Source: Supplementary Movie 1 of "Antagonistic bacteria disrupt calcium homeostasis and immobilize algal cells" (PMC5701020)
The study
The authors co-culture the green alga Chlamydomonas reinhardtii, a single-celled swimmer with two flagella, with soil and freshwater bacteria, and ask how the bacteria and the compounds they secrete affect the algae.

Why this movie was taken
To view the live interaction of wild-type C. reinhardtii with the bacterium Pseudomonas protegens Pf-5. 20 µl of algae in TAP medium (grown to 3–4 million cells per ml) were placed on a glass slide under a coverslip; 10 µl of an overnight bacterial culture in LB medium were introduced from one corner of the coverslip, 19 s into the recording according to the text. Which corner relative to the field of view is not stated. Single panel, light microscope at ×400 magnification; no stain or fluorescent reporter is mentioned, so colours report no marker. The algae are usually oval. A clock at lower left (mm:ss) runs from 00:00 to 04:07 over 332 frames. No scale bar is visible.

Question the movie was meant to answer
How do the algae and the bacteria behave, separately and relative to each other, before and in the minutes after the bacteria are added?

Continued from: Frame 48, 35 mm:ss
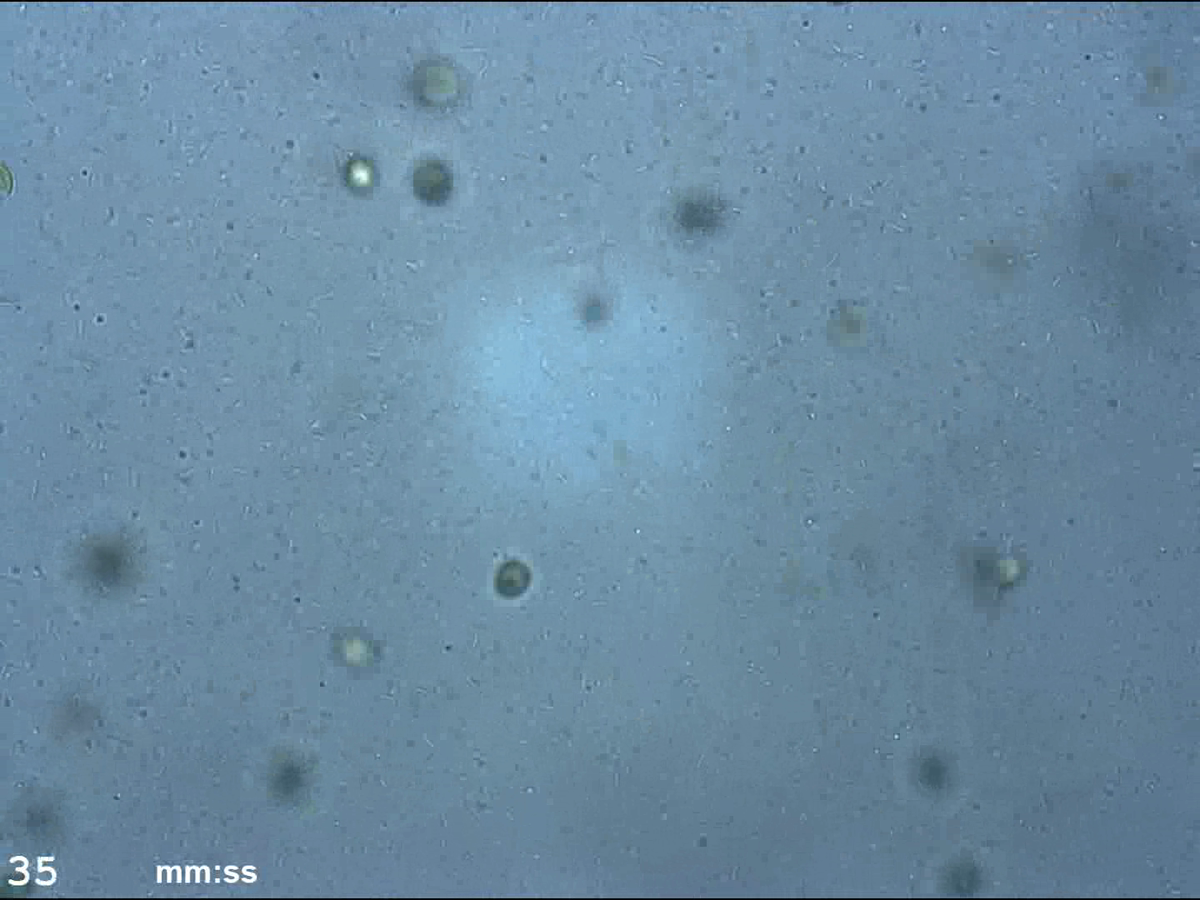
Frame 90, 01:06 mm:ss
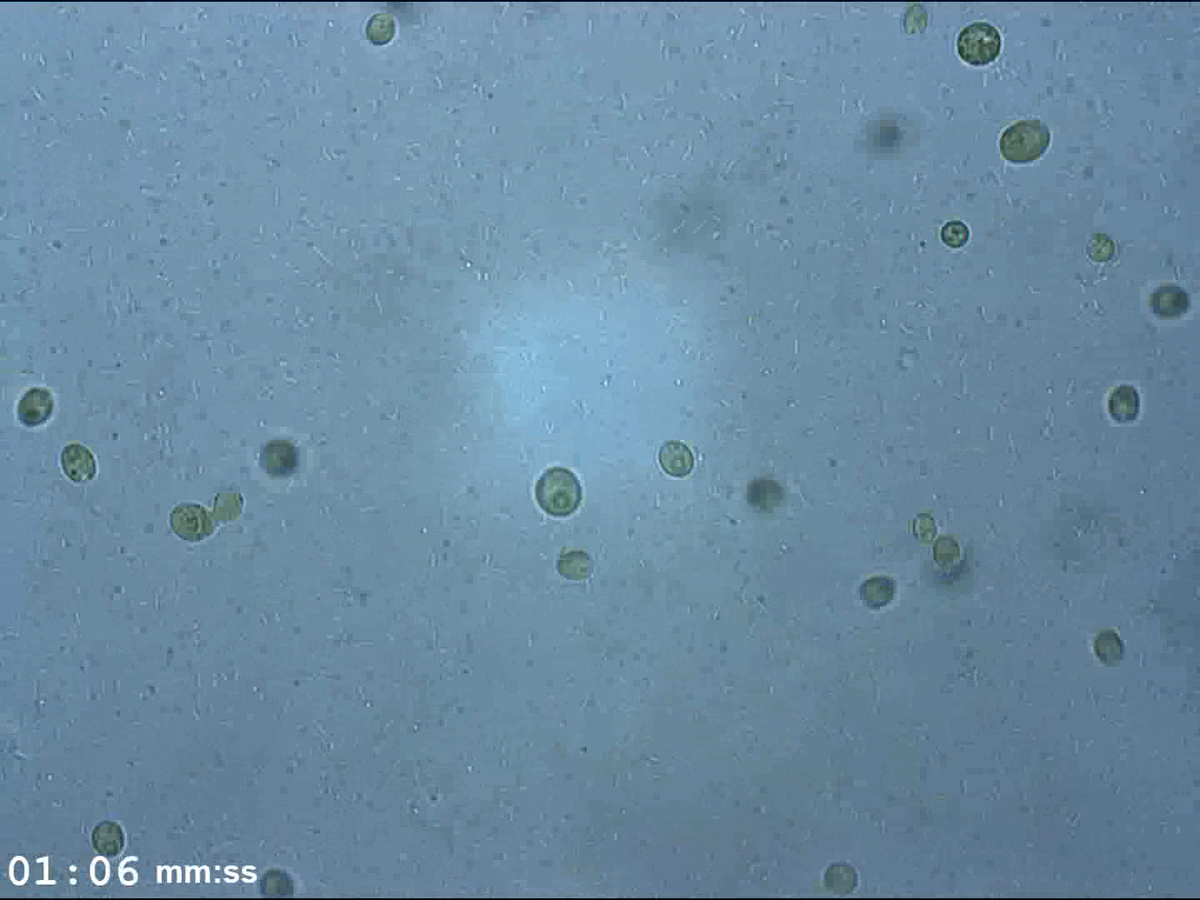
Some algae are still carried passively by a fading current. Two blurred cells near the centre, apparently the same ones, travel together from 35 to 45 s, covering less distance in the second 5 s. This shared path supports the earlier view that some algae are no longer propelling themselves.

At 50 s the held alga at left sharpens together with the dark dots, so both probably sit on one glass surface. Focus then moves to another plane, where sustained stillness first shows. From about 57 s to 01:05 several algae, including a large round one and its smaller neighbour at right, a touching pair and one at lower left, stay within about a cell width or creep slightly. Elsewhere algae still come and go within a second or two, so part of the population swims.

At 01:05 these cells are replaced at once by others, and the next arrangement shifts as a unit by 01:06, so the field itself has moved. The 20 or so algae now in or near focus are therefore mostly newly viewed cells, not algae that have multiplied or gathered. They are oval to round with visible chloroplasts, so no gross shape change is evident. *P. protegens* rods are in focus and dispersed, without halos around the still algae.

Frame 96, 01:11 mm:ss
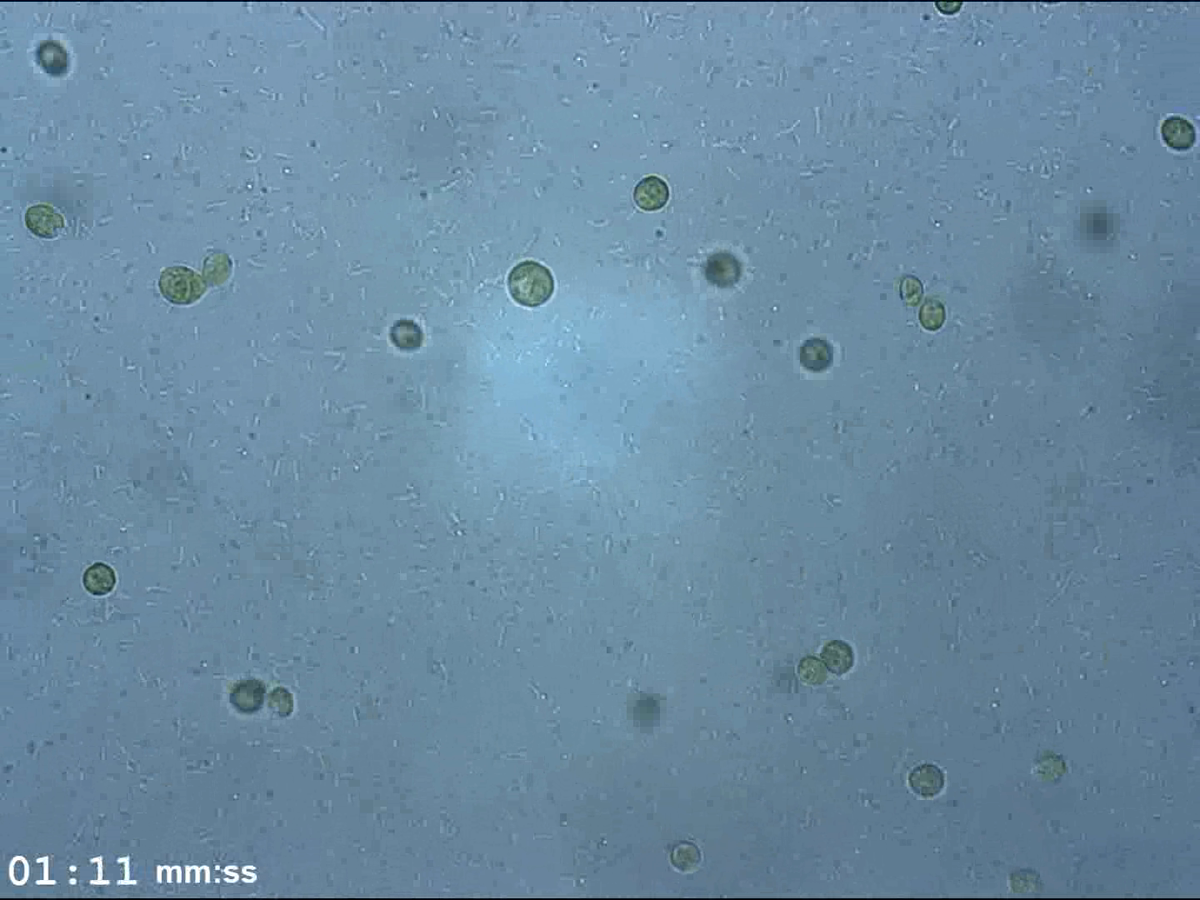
The algae now separate clearly into cells that have stopped travelling and cells that still swim. From 01:06 to 01:08 many algae, including the large one and two close pairs, shift together with almost unchanged spacing as the field finishes moving. Then, from 01:08 to 01:11, about ten stay nearly fixed. These cells have probably settled near the glass, though some creep slightly and so need not adhere.

Meanwhile other algae enter focus, move between and past the held cells and disappear within a second or two, so flagellar propulsion persists in part of the population. The non-travelling fraction is larger than at baseline: about 8 of 20 detected algae hold their place for 3 s, against at most about 5 of 40 before the addition. This is consistent with early loss of motility, but the focal plane may favour settled cells. Bacterial metabolites, the LB medium and flow shock all remain possible causes.

The large alga looks slightly rounder by 01:11, though turning could explain that. *P. protegens* rods remain dispersed, with no clear gathering around either group.

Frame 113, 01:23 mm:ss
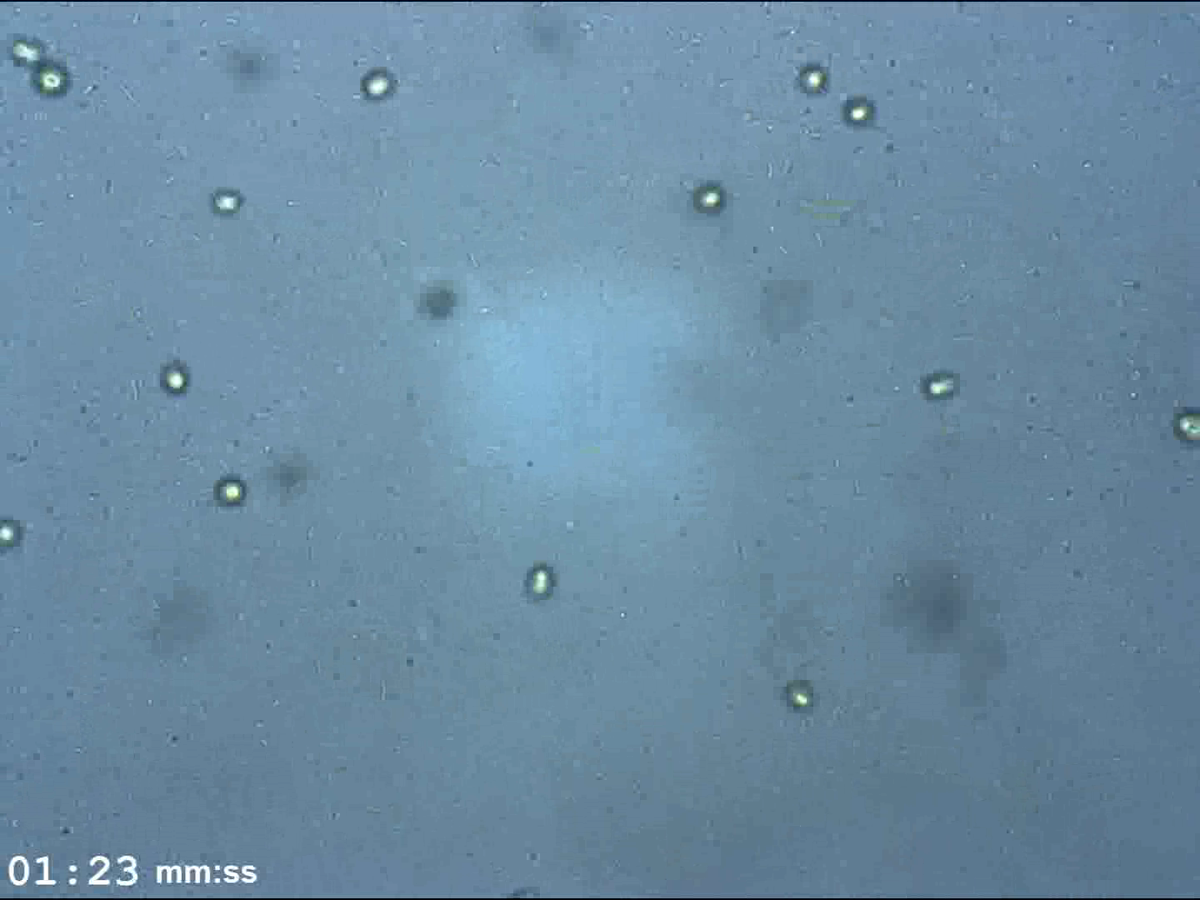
Many algae have now stayed non-travelling for about 10 s. Before bacteria were added only the few stuck cells held longer than this, and the longest hold that ended in departure was about 8 s, so holding this long across so many cells strengthens the case for sustained loss of propulsion. From 01:11 to 01:21 the large-celled pair at left barely moves, while the large central alga and its two neighbours only creep, unequally, so some hang loosely and drift. Two touching pairs at right swing around their contact and the lower-left pair separates, so close contact need not mean firm adhesion. A few algae still pass through within 2 s, so some keep swimming.

Flagellar stalling or calcium-triggered shedding, prompted by *P. protegens* secretions, is a plausible cause. The bacterium's lipopeptide orfamide A is known to raise algal calcium and immobilise this alga within about a minute (PMC11009677), but LB and flow shock remain possible here. At 01:22 all the algae streak along one axis together and by 01:23 the whole arrangement is replaced, so the field moved and individuals cannot be followed across that step.

Bright centres and fading bacterial rods reflect refocusing, which leaves rounding and bacterial gathering unresolved.

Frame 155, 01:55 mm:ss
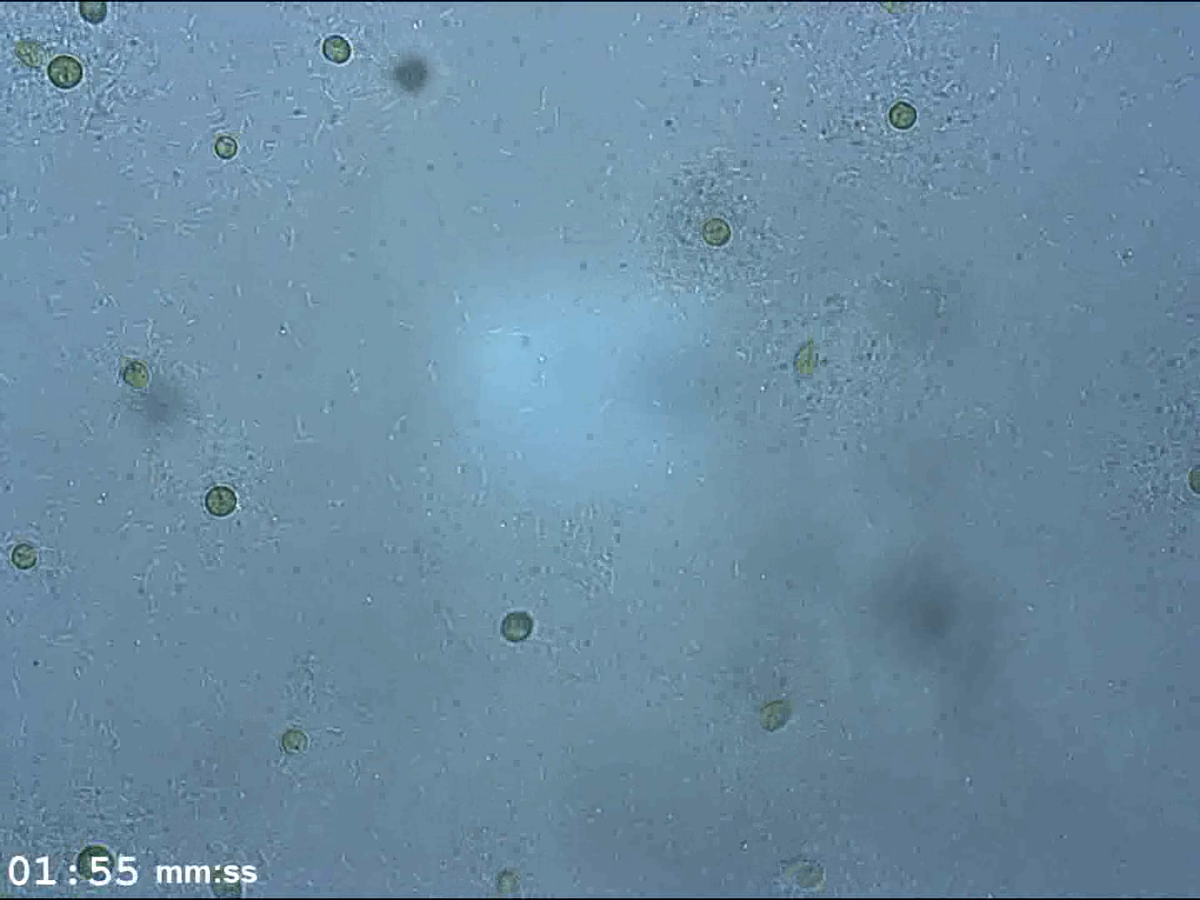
*Pseudomonas protegens* is now crowded around individual algae, so the dispersed distribution in earlier notes no longer holds here. As focus reaches this plane, between 01:33 and 01:38, rods are already dense around the alga right of centre and around one further up at right, so these crowds may have begun forming earlier, unseen. The cloud right of centre changes little from then to 01:55. True gathering shows best around the round alga at lower left, where rods thicken from 01:38 to 01:55 in nearly steady focus while the liquid between cells stays sparser. Directed swimming up a gradient probably drives this. Leaked algal nutrients or photosynthetic oxygen could attract the bacteria, and a stationary alga would let such a gradient build. Some algae, including the one below centre, have little or no swarm, so attraction is uneven.

About ten algae can be followed for the full 32 s, mostly creeping and turning in differing directions. This strengthens the evidence for sustained loss of propulsion, though not its cause. The alga below centre is different: it stays local but jerks by up to about two cell lengths within a second, so its flagella probably still beat. It appears oval at 01:49 and round at 01:55, so turning remains an explanation for circular outlines.

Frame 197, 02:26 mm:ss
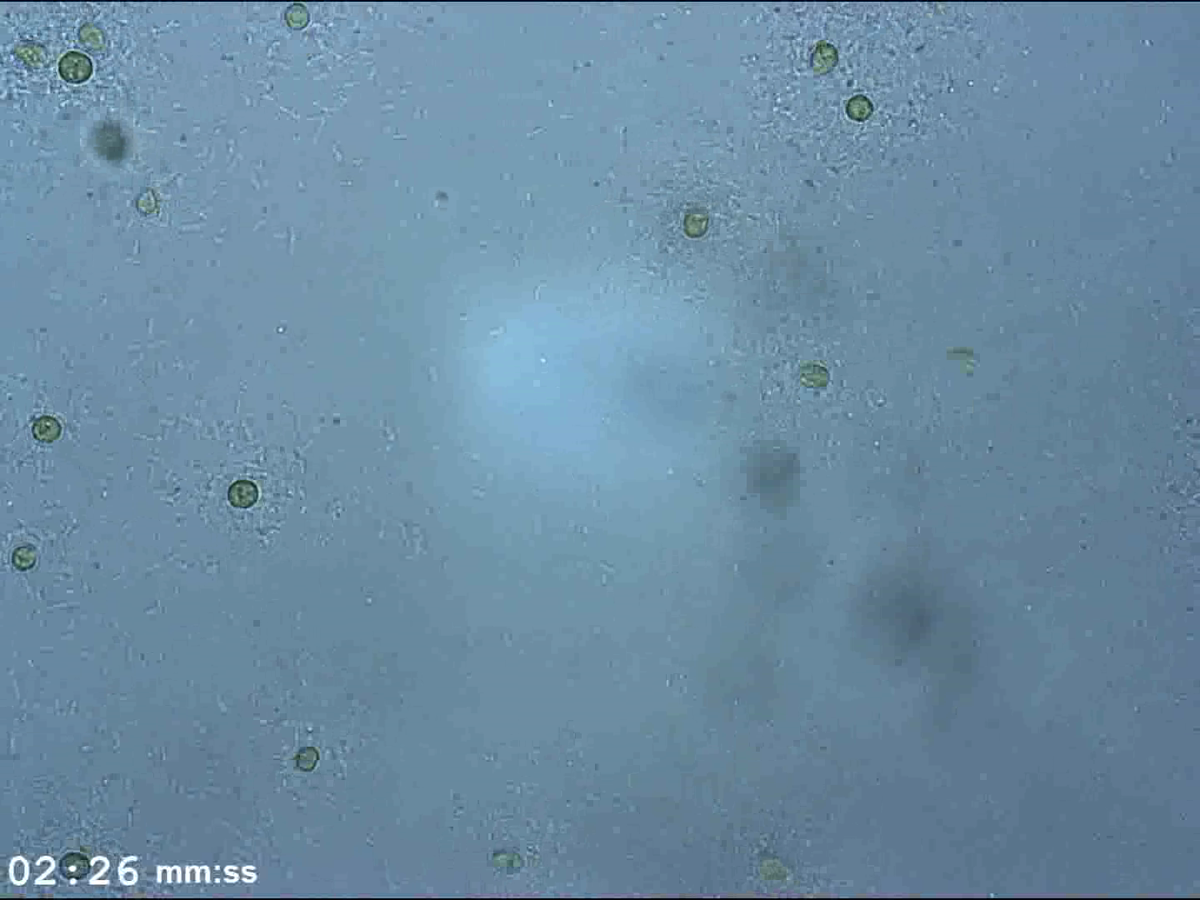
Arrest is not final for every alga: two that had stayed local since 01:23 now leave. The alga below centre goes first, at about 02:01, jerking to and fro and then rising out of focus as it moves roughly four cell lengths in under a second. The alga at left, lightly ringed by rods, follows between 02:03 and 02:05 in steps of similar size. Their neighbours hold still and the two take different paths, so this is probably flagellar swimming, not current. Several other blurred algae cross the field between 02:01 and 02:07, so other swimmers also remain. Most long-tracked algae still only creep.

*Pseudomonas protegens* keeps a loose crowd around the alga right of centre without obviously sticking to it. This alga wanders by about its own width and often sits to one side of the cloud, which is about as dense as at 01:55, so the rods are probably tracking a local gradient. The halo of the lower-left round alga thickens modestly, and rods also become denser near the upper-right alga, while the central liquid stays sparse.

A dark alga at left drifts slowly toward the upper-left group throughout, sharpening gradually; it is probably a non-swimmer sinking in a weak current. The swarmed alga now looks oval, so there is still no general rounding.

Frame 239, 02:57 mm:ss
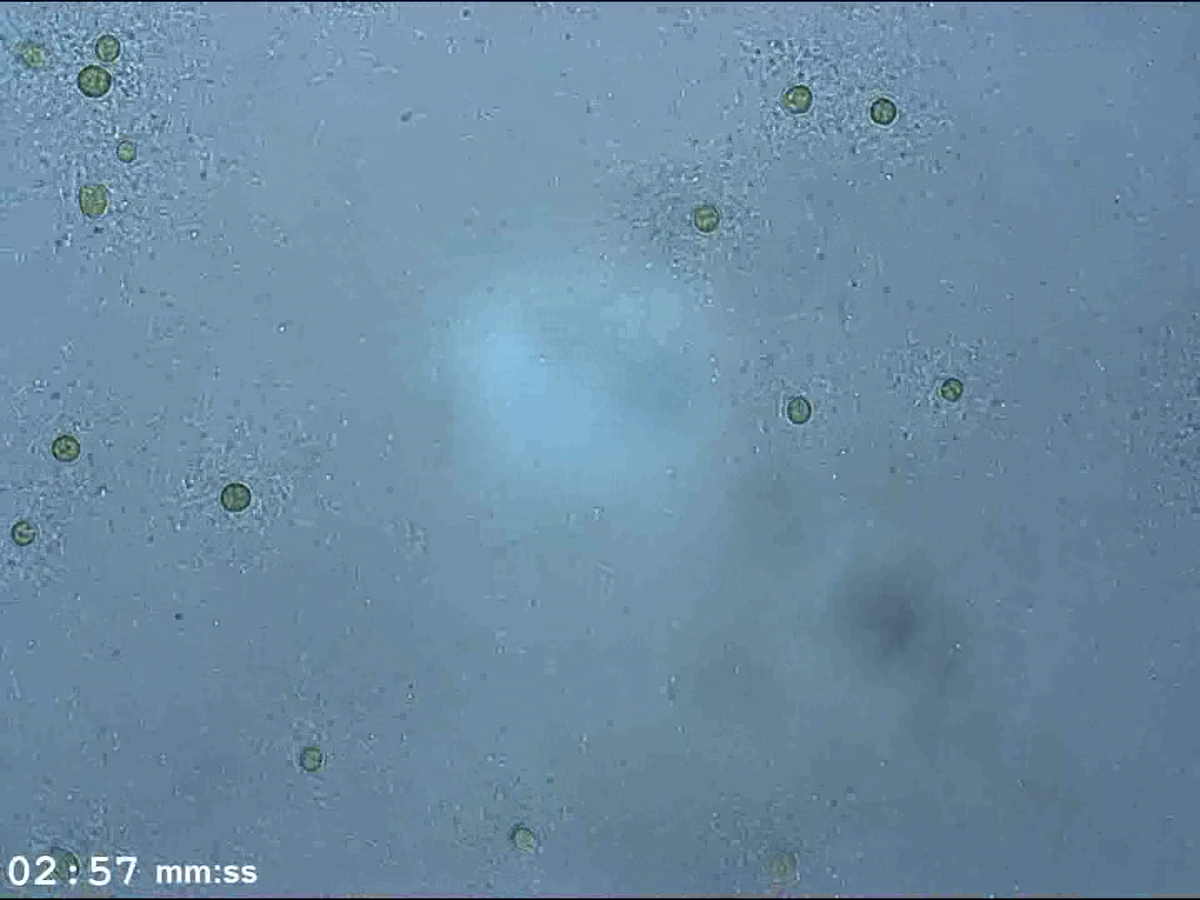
*Pseudomonas protegens* keeps local crowds around algae that have stopped travelling. The cloud around the swarmed alga right of centre shifts and varies in density without growing steadily, while rods now form a clear loose halo around the small alga at far right. Rods thus seem to be continually exchanged, probably by swimming in a chemical gradient.

The drifting dark alga at left comes into focus by 02:37 and joins the upper-left group, supporting a sinking cell. It then shifts two to three cell widths by 02:47 while most neighbours creep, so residual flagellar strokes or stirring by the dense rods may move it.

Most tracked algae have now gone over 75 s without sustained travel. Two blurred algae seen only at 02:47 suggest some still swim at other depths. Outlines look mostly circular, but one alga right of centre turns from lengthwise oval to nearly round within 20 s, so orientation could still explain this; true rounding remains unproven.

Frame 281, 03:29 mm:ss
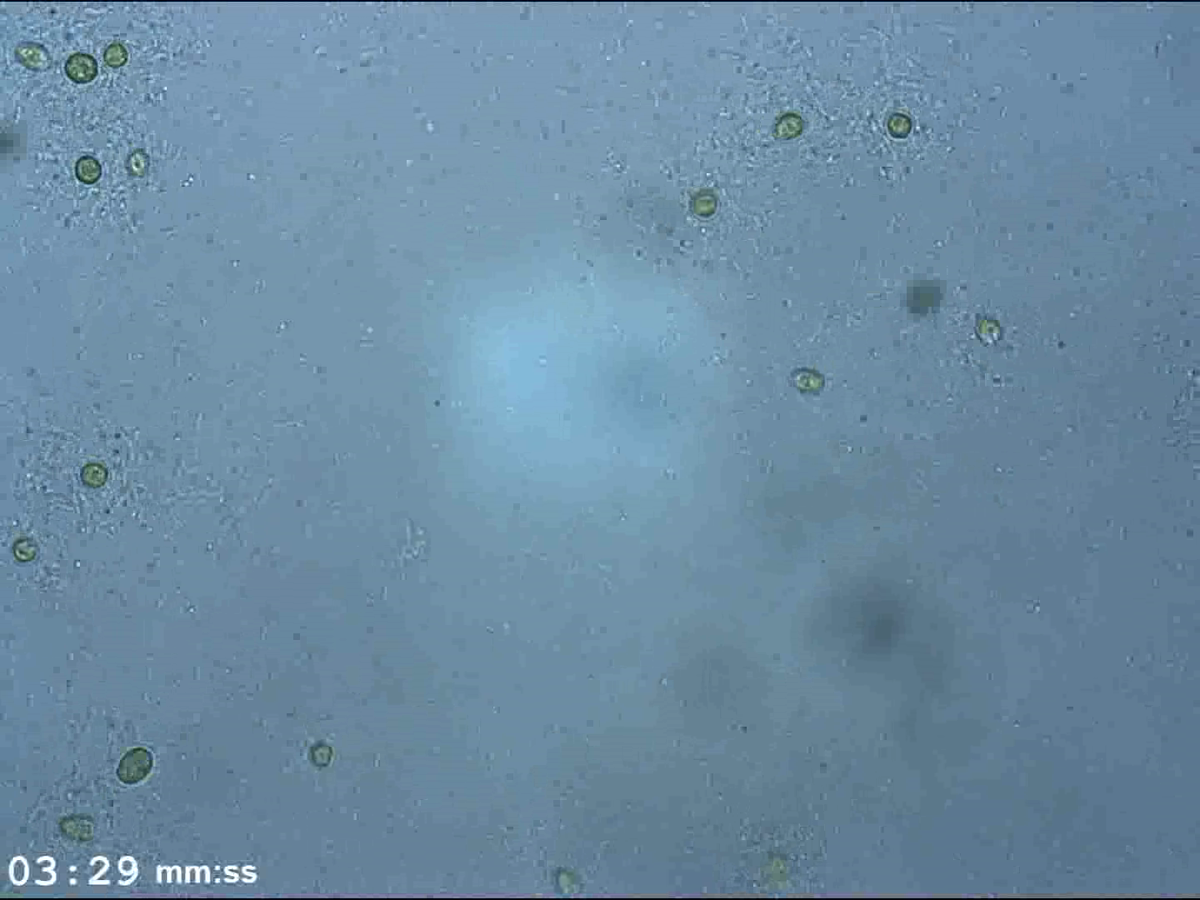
An alga crowded by bacteria can still swim away. The dark, round alga at left, ringed by *Pseudomonas protegens* at 02:57, creeps toward its neighbour, shifting almost two cell widths between 03:08 and 03:13, and jerks on the spot until 03:20. It then lifts out of focus and travels about two cell widths per frame, some three widths per second. Neighbours barely move, so a current near the glass cannot explain this; flagellar beating has probably resumed or was never lost. A second blurred alga passes the same place on another heading, and from 03:23 to 03:29 one alga, possibly one of these two, crosses much of the field at about four cell lengths per second, so real swimmers remain.

The large alga that settles into focus at lower left is a different cell, since it enters from the edge at 03:18 to 03:19, before the crowded alga leaves. Rods persist around the neighbour left behind, with some thinning at the empty side, which fits swimmers following sources rather than clinging to one cell. The swarmed alga right of centre keeps its cloud at about the same density but sits toward one side of it, and the upper pairs keep theirs.

Several tracked algae that looked circular at 02:57 are now oval with pale notches, so earlier roundness was probably largely orientation.

